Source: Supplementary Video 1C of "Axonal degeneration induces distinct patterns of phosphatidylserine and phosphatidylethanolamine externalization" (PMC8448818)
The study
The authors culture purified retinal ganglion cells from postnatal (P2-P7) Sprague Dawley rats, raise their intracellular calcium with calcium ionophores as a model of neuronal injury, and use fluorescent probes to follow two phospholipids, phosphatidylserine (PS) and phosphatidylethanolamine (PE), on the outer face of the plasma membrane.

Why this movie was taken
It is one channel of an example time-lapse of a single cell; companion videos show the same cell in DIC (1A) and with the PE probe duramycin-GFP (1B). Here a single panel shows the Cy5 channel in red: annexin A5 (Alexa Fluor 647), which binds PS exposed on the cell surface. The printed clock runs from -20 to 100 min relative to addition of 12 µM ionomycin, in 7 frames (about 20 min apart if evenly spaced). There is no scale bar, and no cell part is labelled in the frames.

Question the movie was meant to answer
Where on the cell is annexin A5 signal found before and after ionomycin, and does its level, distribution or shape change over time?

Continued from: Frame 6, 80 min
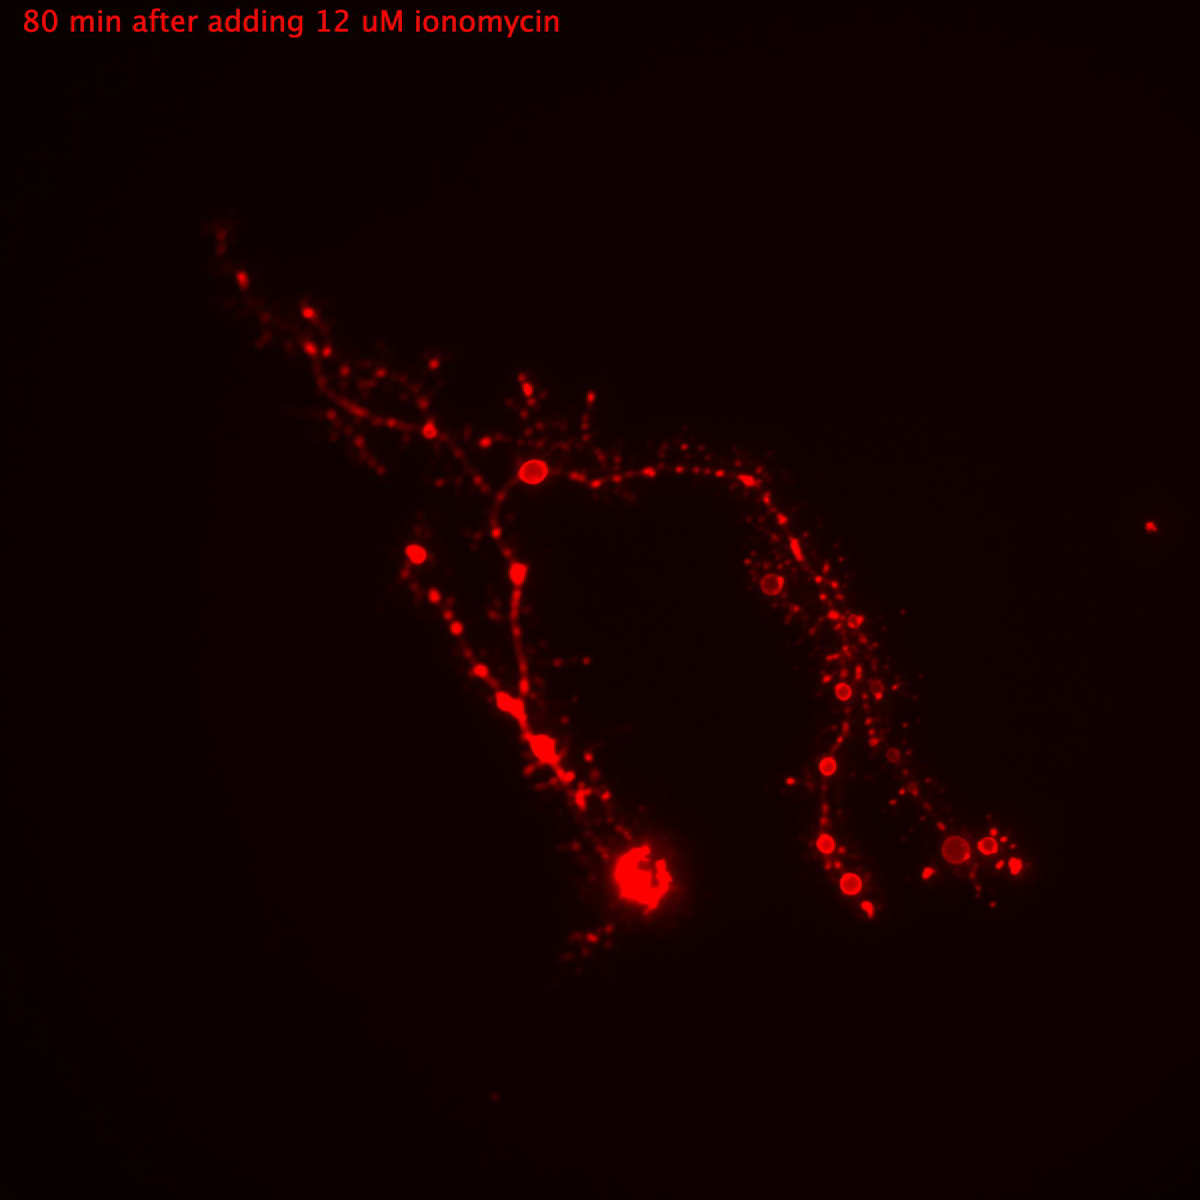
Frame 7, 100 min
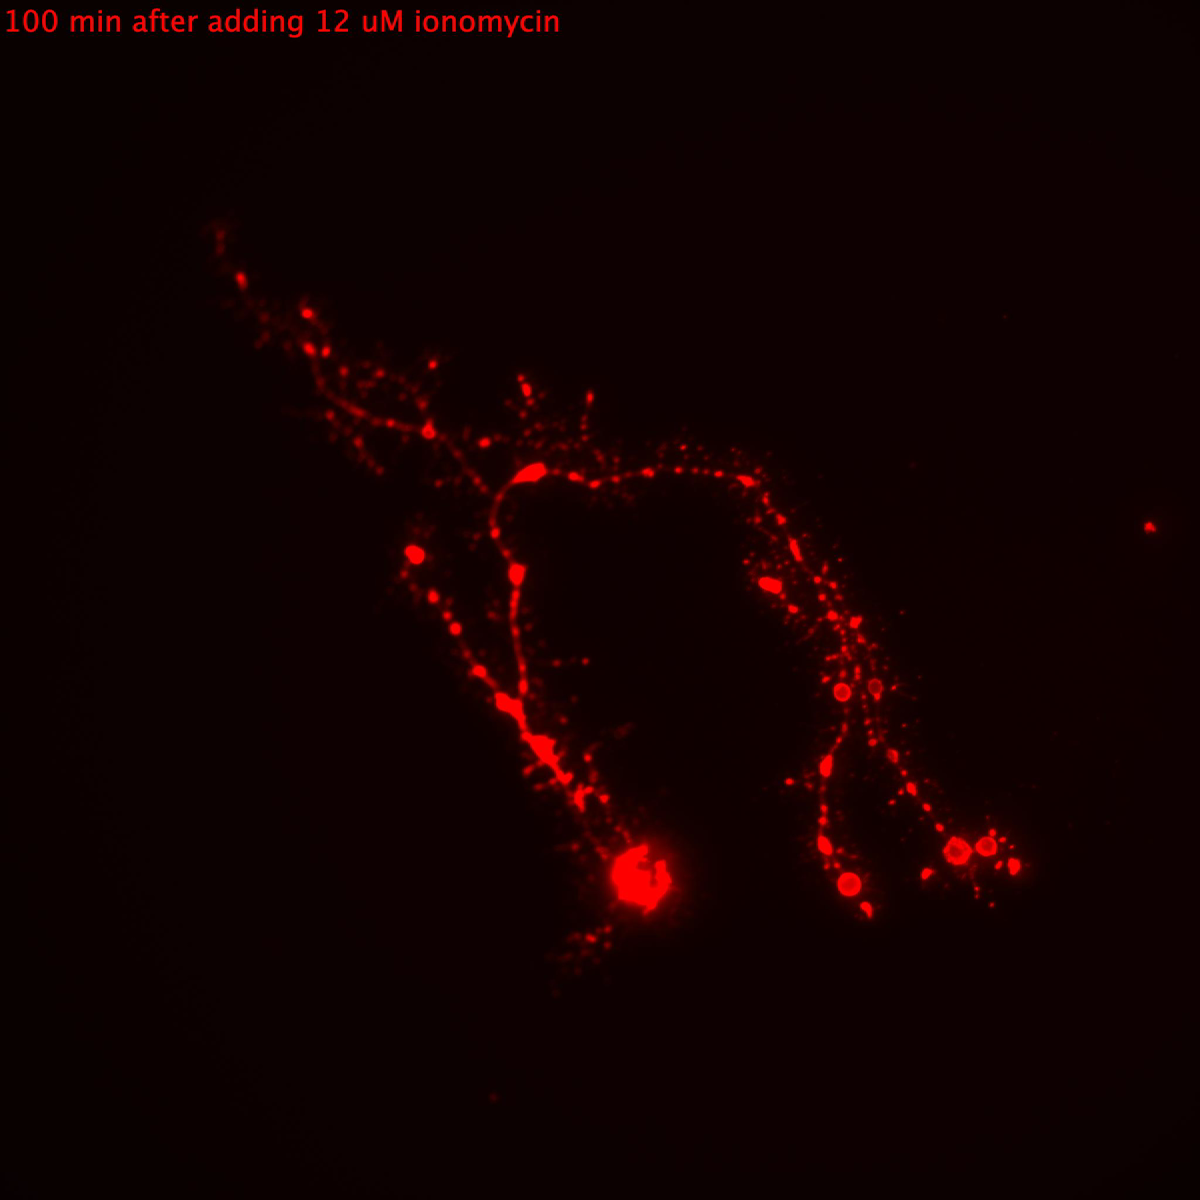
Bleb collapse is now spreading through the neuron, after its first cases at 80 min. The large bleb at the bend of the arch has gone from an annexin-rimmed sphere to a solid, spindle-shaped body along the shaft. The swollen tip of the side branch beside the descending arm has become a compact clump, and two blebs on the inner terminal branch have tapered. The companion DIC view shows the same bodies shrunken and granular, so an optical cause is excluded.

These blebs have probably lost fluid, either by rupture, which would let annexin reach inner-leaflet PS, or by deflation, which would crumple labelled membrane into less space. In injured sympathetic axons, swellings become permeable to small dextrans from about 50 min after injury [PMC7508847], so rupture is plausible, but annexin alone cannot separate the two.

Collapse is not uniform: several blebs remain round. The large terminal bleb, a former growth cone, is much brighter, with an angular outline, and its DIC image has turned from a smooth sphere to a granular mass, so it too is probably failing. PS exposure now marks the outer branch leading to it as a beaded string, more than twice as bright as at 80 min. The soma stays saturated and keeps its clear bulge. The arbor keeps its layout, but in DIC its finer neurites are rows of beads whose connecting strands are often not resolved.

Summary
A healthy neuron uses ATP-driven flippases to keep phosphatidylserine (PS) on the inner leaflet. Raised calcium can inhibit flippases and activate scramblases, exposing PS, while calpain and microtubule loss can loosen membrane from its skeleton. In cut sensory axons, calcium rises about half an hour before annexin binds [PMC8612704]. The movie fits this scheme but shows neither calcium nor these enzymes directly.

At -20 min this retinal ganglion cell had a weak annexin A5 rim on its soma and sparse neurite beads. By 0 min the soma exposed far more PS and, in the companion DIC view, growth cones were already rounding. By 20 min annexin-rimmed blebs were clear on the terminal branches. By 40 min exposure was nearly continuous on the shaft between soma and fork, while DIC showed large, barely labelled blebs along the arch. By 60 min a new swelling had formed near the soma and the bleb at the bend had gained a rim. By 80 min the middle of the arch was a string of bright beads and the first blebs had collapsed; by 100 min more had followed. The arbor kept its layout, but its finer neurites were reduced to beads.

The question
The movie answers this partly. Where annexin binds and how its pattern changes are clear: a soma rim and scattered beads at -20 min, a much brighter soma at 0 min, terminal bleb rims at 20 and 40 min, neurite shafts and more bleb rims from 40 to 80 min, and collapsed, bright bodies at 80 and 100 min. Signal rises overall; the soma shows the largest early jump. The time a bleb first shows annexin is not the time it forms: DIC often shows it earlier.

Cause and amount are less certain. The soma's main jump appears in the 0 min frame, which may precede or follow addition; background and isolated particles doubled then too, and the soma rose more than fivefold. Saturation hides later gains. One particle away from the cell brightened another threefold by 100 min, so slow probe binding adds to the rise. Focus shifts, and there is no untreated cell. Annexin cannot exclude rupture at late times.

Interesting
First, neighbouring blebs had different fates: one on the descending arm and one between fork and bend collapsed between 60 and 80 min, those at the bend and side-branch tip between 80 and 100 min, and others stayed round. Collapse is clear in both channels; rupture is only a guess. A cytosolic fluorescent protein plus an impermeant dextran, imaged every minute, would distinguish rupture from deflation.

Second, swelling and strong PS labelling are separable. Blebs at the bend, descending arm and side-branch tip were round in DIC by 40 min, but annexin marked them clearly only at 60 to 80 min; the descending-arm bleb became bright only as it collapsed. Scrambling may lag swelling, or annexin may have entered on collapse. The order is fairly secure, the cause is not. A general membrane dye beside annexin, with a TMEM16F knockout, would test this.

Third, stretches of the same arching process exposed PS at different times: near the soma by 40 min, mid-arch by 80 min, outer terminal branch by 100 min. The PE probe outlined the mid-arch from 0 min and changed less, so focus alone does not explain the delay. Calcium load or ATP supply may differ locally; calcium and ATP sensors imaged with annexin would test the cause.

